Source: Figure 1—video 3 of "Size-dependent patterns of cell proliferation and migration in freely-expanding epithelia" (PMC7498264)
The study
The authors grow flat, single-layered sheets of MDCK-II dog kidney epithelial cells inside silicone stencils on collagen IV-coated plastic for about 18 h, remove the stencil so that the edges are free, and follow the tissues by time-lapse for about two days. They compare tissues of different starting size, shape and density.

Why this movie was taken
It compares starting shapes. Three tissues are shown side by side, labelled by aspect ratio: 1:1 (circle), 4:1 and 8:1 (ellipses, long axis vertical). They are described as having the same starting area and cell density but different perimeters. No drug or other treatment. The cells carry the FUCCI cell-cycle marker, but the panels are greyscale, with no FUCCI colours; they are probably 4X phase contrast with the surroundings blacked out (not stated for this movie). Each image is stitched from a montage of fields. The clock runs from 0 to 2880 min, about 20 min per distinct frame; imaging began 30 min after stencil removal. Scale bar 1 mm.

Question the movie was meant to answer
How do the outline and area of a tissue change over time after release, and does starting shape make a difference?

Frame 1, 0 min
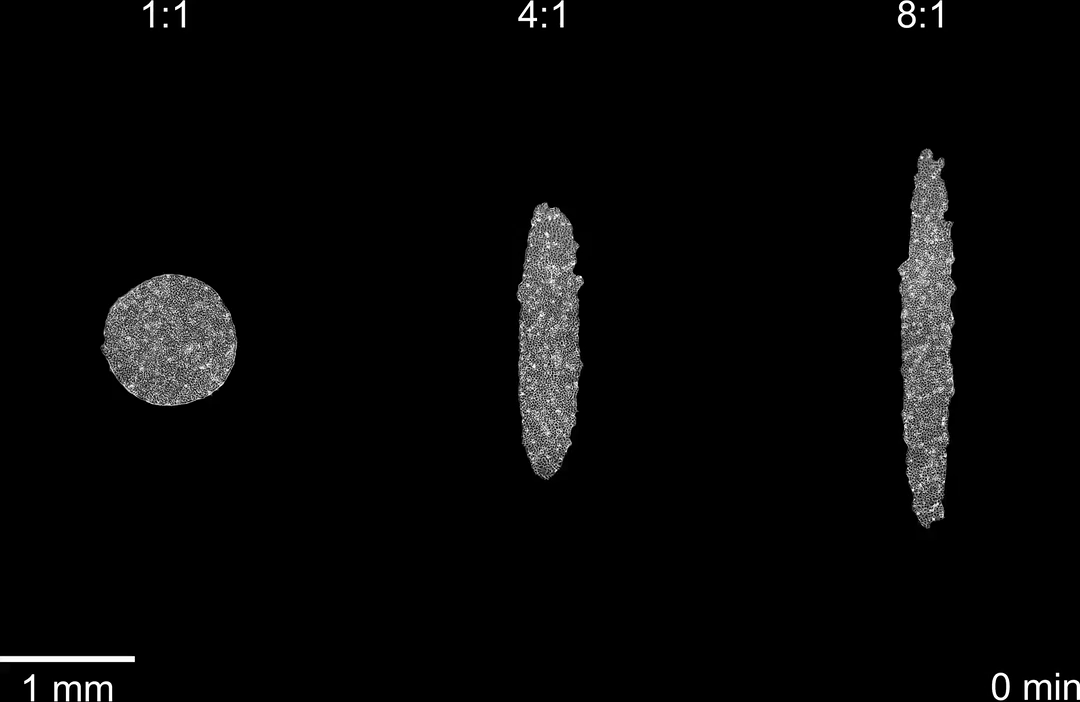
These MDCK-II sheets are kidney epithelium reduced to one layer: E-cadherin junctions couple neighbouring cells mechanically, while integrins grip the collagen IV. Inside a confluent sheet, contact with neighbours restrains both crawling and division. At a free edge, cells normally polarise outward, extend Rac- and Arp2/3-driven lamellipodia and pull on the cells behind, and followers can extend cryptic lamellipodia of their own. Spreading therefore combines edge-driven migration with growth in cell number.

The experiment separates these contributions by varying how much edge serves a similar population. The circle is about 1 mm across, and the ellipses about 2 by 0.45 mm and 2.8 by 0.4 mm, so the areas roughly match while the 8:1 tissue has nearly twice the circle's perimeter. If edge cells set the pace, the slender tissue should gain relative area fastest.

Thirty minutes after release, all three sheets are still compact, with small, tightly packed cells right up to the margin and no obvious multicellular fingers. Scattered bright spots are probably rounded cells, dividing or dying, which this contrast cannot distinguish. The circle's edge is smooth; the ellipses already carry small bumps and notches, more likely left by the stencil than made by migration so soon.

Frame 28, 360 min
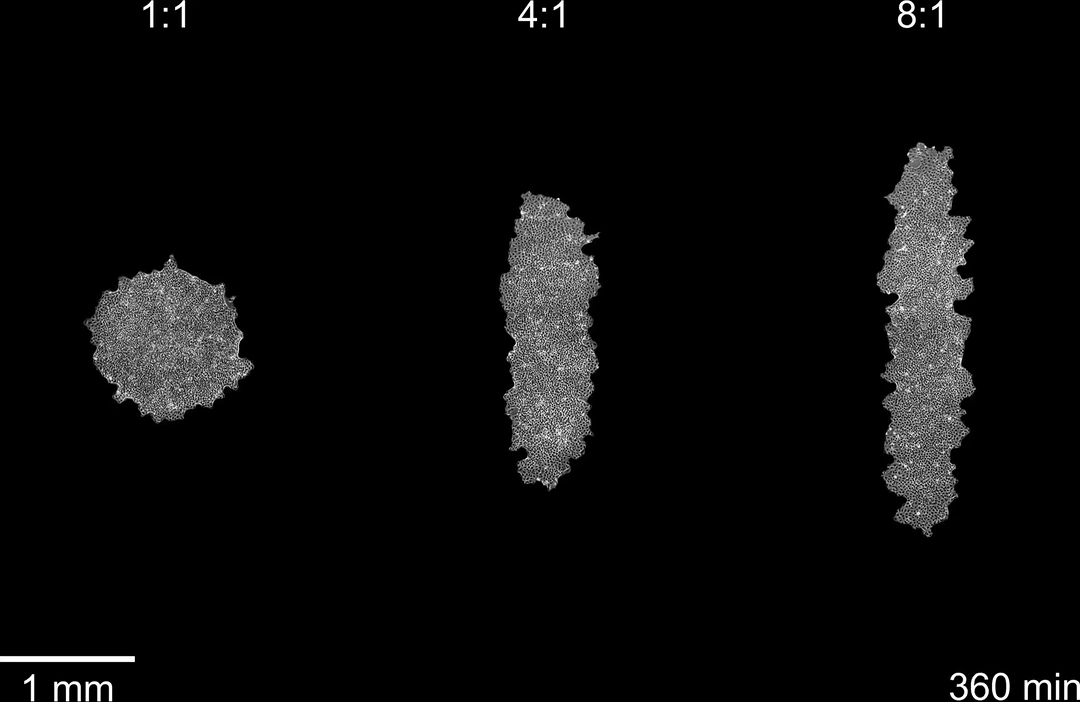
The sheets have switched from confined to spreading: edge cells are probably polarising outward, crawling on collagen IV and pulling followers through their junctions. The three shapes do not start together. In the first two hours the circle's edge advances only about 6 µm/h on average, against 12 (4:1) and 15 (8:1); by the last two hours all move at 17–19 µm/h. The circle carries only a few small points by 120 min and a full ring of fingers later, while the ellipses are serrated by 60 min. One early bump on the 8:1 flank grows into a broad lobe, so stencil irregularities may seed some fingers. Leader cells, or actomyosin cables across the notches, could sustain this roughness, but neither is resolved here.

By 360 min the area has grown by about 32% in the circle, 56% in 4:1 and 70% in 8:1. The ellipses widen far more, relative to their size, than they lengthen, so they become stubbier. More edge per unit area explains much of this ranking, and the circle's slower start adds to it; similar proliferation alone would not produce it. Each sheet remains continuous, and bright rounded cells become sparser, perhaps as cells flatten or loose cells clear.

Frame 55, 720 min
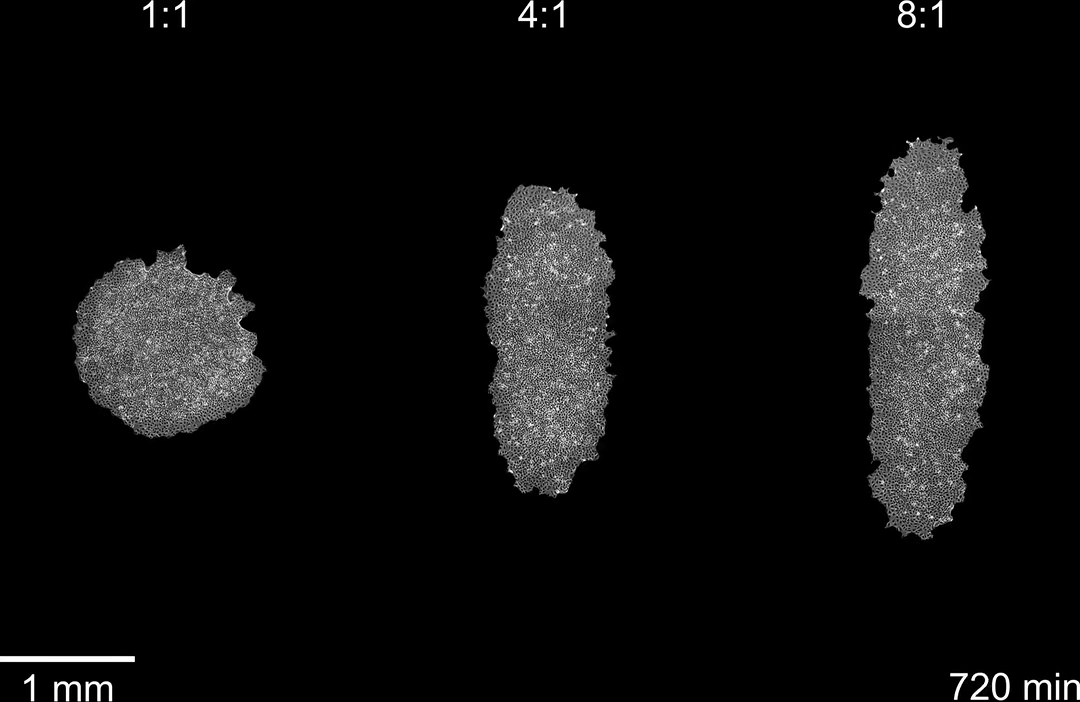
The three sheets are now in sustained outward spreading, and their borders are advancing more as continuous fronts. Between 360 and 540 min many of the clefts on the 8:1 flanks fill, though a notch near its upper end persists. Cells beside a cleft probably crawl into it, helped by actomyosin cable tension along its concave edge. The circle smooths along its lower and left margins but keeps fingers and notches at its upper right, so local roughness does not set its overall pace.

The early advantage of the slender shapes has already stopped growing: each tissue gains about 44% in area. Widening the ellipses has cut their edge per unit area from about 6 and 7 per mm at release to 3.1 per mm, close to the circle's 2.9. Their tips lag while the flanks advance about 19–23 µm/h, so their average front, about 17 µm/h, is slightly slower than the circle's 19. The ellipses stay ahead in total growth, about 2.3 and 2.4 times the start against 1.9.

Bright cells, sparser at 360 min, become more numerous in the ellipses but not clearly in the circle. Released cells may be re-entering the cycle and rounding for mitosis, though extrusion or death would look similar. The 8:1 tissue's abrupt midline brightness step is probably a stitching seam.

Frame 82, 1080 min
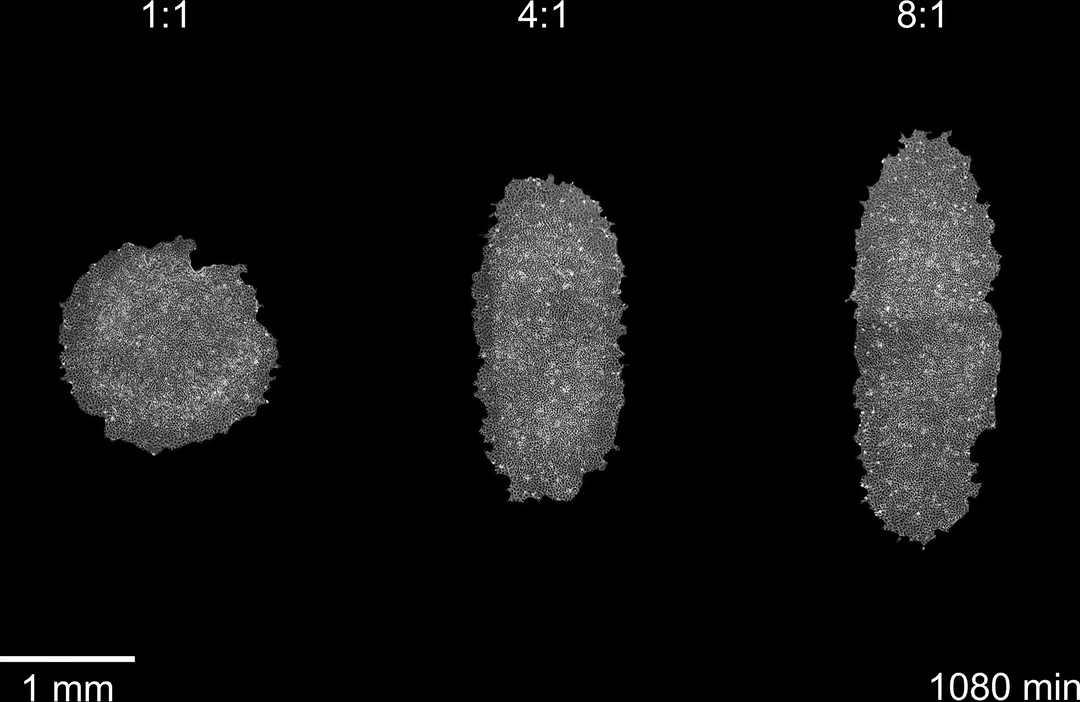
The three sheets are still driven from their edges, but the growth ranking has turned over: the circle gains about 32%, 4:1 about 27% and 8:1 about 25%. Length-to-width ratios have fallen to roughly 2.2 and 2.8, and edge per unit area is now almost the same in all three, so perimeter no longer favours the ellipses. The difference lies in the fronts. The circle's margin averages about 17 µm/h, close to before, while the ellipses' fronts slow to 13–14 µm/h averaged around the outline. Their flanks still make 18–19 µm/h, but their tips only 6–8 µm/h, perhaps because a narrow, convex end has few cells pulling together.

Neighbouring fingers merge as cells fill the spaces between them: the circle's right-hand clefts largely close, leaving one deep notch, while fine new points appear along its sides. Filling these clefts also contributes to the circle's gain. On the 8:1 tissue, the upper-flank notch fills; the straight-cut step lower down may partly be a montage boundary.

The sheets stay confluent at more than twice their starting area, so division has probably joined cell spreading in supplying coverage. The circle's dimmer rim may contain flatter cells, though uneven illumination could contribute.

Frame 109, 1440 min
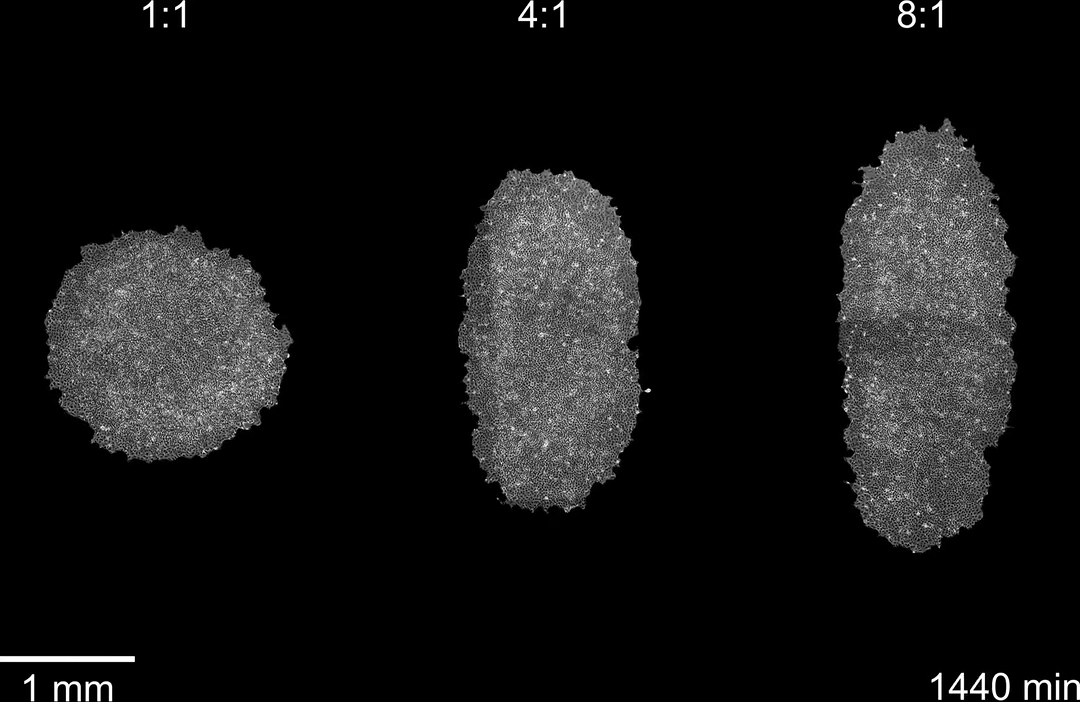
All three sheets keep spreading from their edges, and their relative growth has evened out: each gains about 24–25%, too close to rank. Averaged round the outline the fronts all move at about 16 µm/h, slower than the 18–19 µm/h of 360–720 min but no longer falling. The ellipses' flanks advance about 17–18 µm/h and their tips about 10–11 µm/h, up from 6–8, so the tips are beginning to catch up. Length-to-width ratios are now near 1.9 and 2.4. The elongated tissues' lead is largely the legacy of their early perimeter advantage.

The circle's last deep notch narrows and then closes between about 1320 and 1440 min, and the 8:1 lower-flank step becomes shallower. Cells on both sides probably crawl inward and form new junctions, possibly aided by actomyosin tension; small fingers persist elsewhere. Inside the circle, followers that had moved mainly outward start to circulate clockwise around the centre at about 4 µm/h in the last two hours, the first sign of collective rotation.

Since release, the circle has covered about three times its starting area and the ellipses nearer four. The interiors remain continuous and tightly packed, so proliferation has probably supplied much of this coverage.

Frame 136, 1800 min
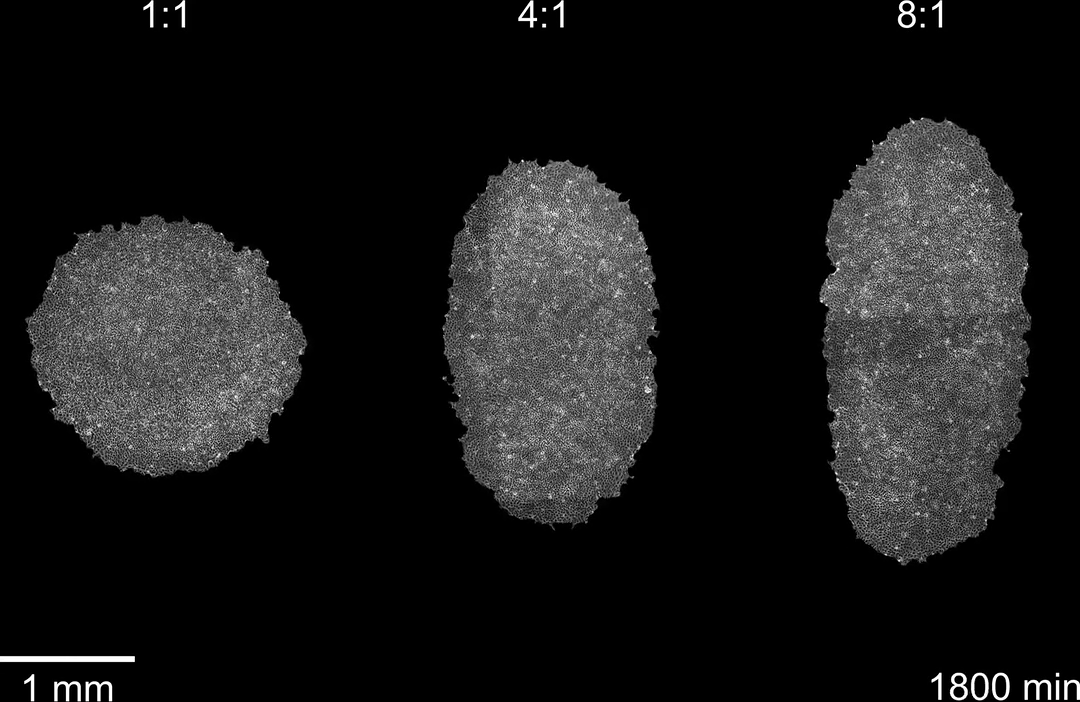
The sheets are still spreading from their edges, and the circle's interior has begun to turn as one body. Cells in its inner half circulate clockwise at about 6–8 µm/h, while their outward drift drops to 3–5 µm/h; the rim still moves outward at about 11 µm/h. The ellipses' followers keep streaming outward with little circulation. In confluent epithelia, persistent cell motility coupled through the sheet's elasticity can produce swirls (PMC7075903); a round tissue without a preferred axis may let one swirl take over.

The circle's margin and the ellipses' flanks advance roughly 15–22 µm/h, and each tissue gains about 22–24% in area, too similar to rank. The ellipses keep rounding, to length-to-width ratios near 1.7 and 2.15. The circle has become slightly wider than tall, so local fronts vary even without imposed asymmetry.

Local fingers remain temporary leaders. The spike at the 8:1 tissue's upper tip is absorbed as neighbouring cells catch up, while a small lobe and notch develop on its left flank. The 4:1 flank reaches and then surrounds a stationary bright body, probably a detached cell or debris, without an obvious lasting stall.

With cobblestone packing retained at roughly four to five times the starting area, flattening alone is an unlikely explanation; division probably supplies much of the added coverage, though individual divisions are unresolved.

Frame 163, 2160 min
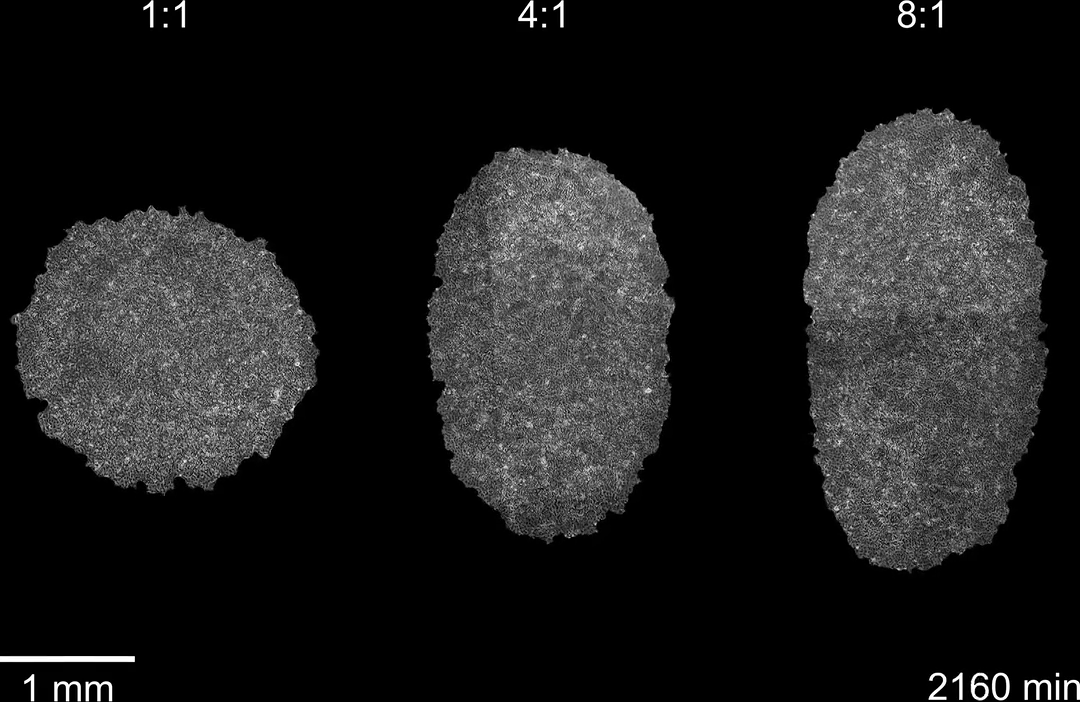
All three sheets are still pushed outward by active edges, while the circle's core now rotates more than it expands. Its inner cells circulate clockwise at about 8 µm/h but drift outward at only 2–3 µm/h, so the core adds little to spreading and the outer zone, still moving out at 9–11 µm/h, does most of it. The ellipses' cores continue to flow outward at 7–9 µm/h, with only a weak opposite turning in 8:1.

The circle's margin advances about 15–17 µm/h and the ellipses' flanks about 19–22 µm/h. Each sheet gains roughly 20–22% in area, slightly less than before; as perimeter per area falls, a steady edge speed yields smaller fractional gains. Length-to-width ratios drop to about 1.6 and 1.9. The 4:1 tips now nearly match their flanks, whereas the 8:1 tips still lag at about half flank speed.

Cells fill the 8:1 lower-flank step and absorb its opposite lobe, while the 4:1 mid-flank notch closes. The circle opens a new notch at its lower left, so fingering continues. The bright body in the 4:1 tissue stays put as the front moves well beyond it, favouring substrate-bound debris that migrating cells bypass. Discrete bright cells thin out in the ellipses but not in the circle, perhaps reflecting fewer divisions there, though image contrast also softens.

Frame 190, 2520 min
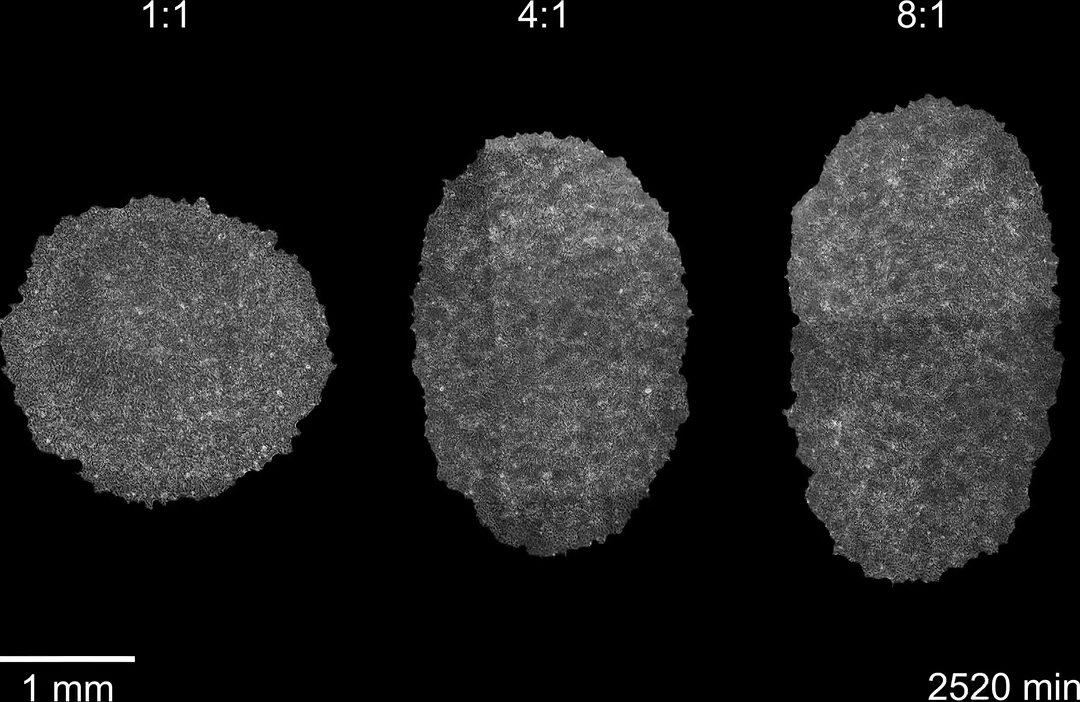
The sheets are still driven outward by crawling edge cells, and the ellipses' tips are catching up with their flanks. The 4:1 flanks and tips advance about 20 and 17–19 µm/h, while the 8:1 tips rise to roughly 14–17 µm/h against 19–22 µm/h on the flanks. As the tips broaden, more cells probably pull together there, and any slowing effect of the narrow ends fades. The circle advances about 14–19 µm/h, and all three gain roughly 19–22% in area. Length-to-width ratios fall to about 1.5 and 1.8.

The circle's core still turns clockwise but slows to about 6 µm/h, with little outward drift, so its collective rotation is past its peak. The ellipses' cores show only weak turning, in the opposite sense, within a mainly outward flow.

Cells fill the circle's lower-left notch, leaving a shallower indentation lower down, while shallow notches form on the 8:1 left flank. The 4:1 upper-left step follows a montage seam, so it may not be biological.

The ellipses' interiors look more mottled, perhaps because cell density or height varies locally. The circle now covers about 5.5 times its starting area and the ellipses 6.5–7. At unchanged packing this would need a doubling every 15–17 h, so proliferation is a plausible main supply, helped by any thinning of the sheet.

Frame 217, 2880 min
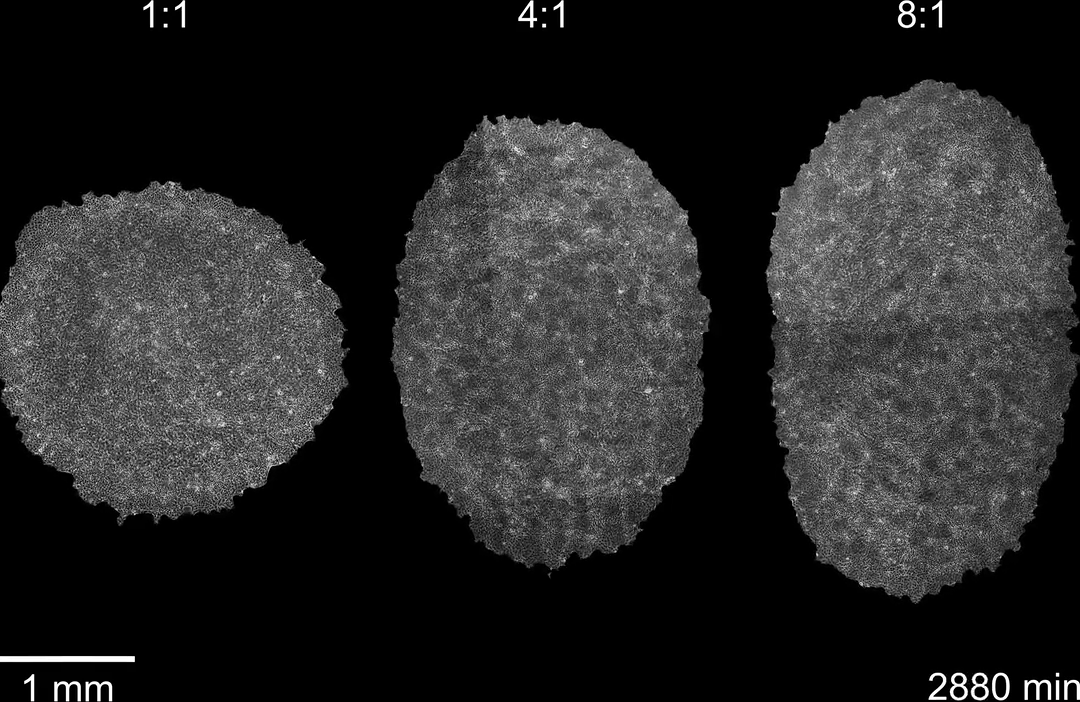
The sheets end the movie still expanding: after two days, crowding and growth in area have not visibly stopped their edge cells. The ellipses' flanks advance about 20–24 µm/h and their tips roughly 15–20 µm/h, so ratios fall to about 1.4 and 1.7. The circle's uncropped margins move about 15–17 µm/h. The 4:1 tissue gains about 20%, 8:1 about 19% and the circle at least 17%; the circle's left edge, and at the very end the 8:1 right flank, meet the frame boundary, so these last two are slight underestimates.

The circle's interior nearly comes to rest. Its clockwise circulation fades from about 4 to 2 µm/h and its core hardly moves outward, while the rim still migrates at about 9 µm/h. Jamming as the core crowds could do this, but cell density is not measured here.

Edge cells still roughen and repair the front: a finger emerges at the circle's lower left by about 2760 min, while the 8:1 left-flank notches largely fill. Darker patches sharpen in the ellipses, possibly density variation or fluid-filled domes, which confluent epithelia can form (PMC10690596).

Coverage has reached roughly 6.5 times the start for the circle and about eight for both ellipses, equivalent to two and a half to three doublings at constant packing. Starting shape thus left a lasting area advantage, won in the first hours when perimeter differed most, while sustained edge advance steadily rounded the outlines.

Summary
MDCK-II cells in a sheet are coupled by E-cadherin junctions and grip collagen IV through integrins. A free edge normally lets marginal cells polarise outward, crawl and pull followers, while division replenishes the sheet. At 0 min the tissues were compact with little fingering. By 360 min all were spreading, and areas had grown by about 32% (circle), 56% (4:1) and 70% (8:1); the circle's edge also started later. By 720 min areas were 1.9, 2.3 and 2.4 times the start, but the gain over that interval was already equal (about 44%), and from 720 to 1080 min the circle gained fastest. Over the first day the circle's margin and the ellipses' flanks advanced about 16–18 µm/h, the tips only about 7–10. Unequal advance rounded the ellipses. Fingers appeared and notches filled repeatedly, including the circle's deep cleft by 1440 min. From about 1400 min the circle's core rotated as one body, fastest near 1800–2160 min, then slowed almost to rest. At 2880 min all sheets were still expanding and continuous, at about 6.5 times the starting area for the circle and eight for the ellipses. Proliferation probably supplied much of this: divisions were not resolved, but in the study's FUCCI movie of a small circle, G2 cells remain widespread to the end.

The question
After release, area grows continuously, and starting shape matters mainly in the first six hours, when edge per unit area differs most. By 360 min the 8:1 tissue leads the circle by about 29% in relative area; the lead then holds near 20–30%. By 720–1080 min perimeter per area is almost the same in all shapes, and growth rates converge or briefly reverse, as expected if edge advance limits expansion, with local front speed deciding the rest. The advantage persists at 2880 min, although 4:1 and 8:1 are then indistinguishable. Ellipses widen more than they lengthen, relaxing to ratios near 1.4 and 1.7 (1440, 2160 and 2880 min), while the circle stays nearly round. The movie answers clearly for outline and partly for area: there is one tissue per shape, the circle's and 8:1 edges are finally cropped, and cell number is unmeasured. Absolute lengths and speeds follow this movie's scale bar; a companion movie whose cells look equally large on screen carries a bar implying values about 1.6 times larger, so comparisons are safer than absolute numbers.

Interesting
1. In the second day the circle's core circulates clockwise, up to about 8 µm/h, while its outward drift falls; the ellipses' cores mainly keep flowing outward. Over the same day their flanks advance about 20–21 µm/h, against about 16 for the circle's margin. A round, axis-free interior may favour one large vortex, and cells that circulate may support the front less. The rotation is clear, and the study's vortex movie shows a similar one; its dependence on shape, and any link to edge speed, is speculative with one tissue each. Replicate circles and ellipses with cell tracking and traction maps could test both.

2. The ellipses' tips initially advance at about half the flank speed or less, then speed up as they broaden. In stencilled MCF7 and MDCK sheets, cells at sharp convex boundaries also migrated more slowly (PMC4831833). Strong convexity, or too few followers pulling together, may limit tip cells. The lag is clear, its cause uncertain. Stencils with graded tip curvature, plus traction microscopy, could test this.

3. Dark patches sharpen across the ellipses' interiors late, but hardly in the circle. They could be fluid-filled domes, or differences in cell density or height. Patchiness is visible, but its identity is speculative, and focus or stitching could contribute. Confocal height maps, nuclear counts and ouabain (which blocks the ion pumping that fills domes) could distinguish these.

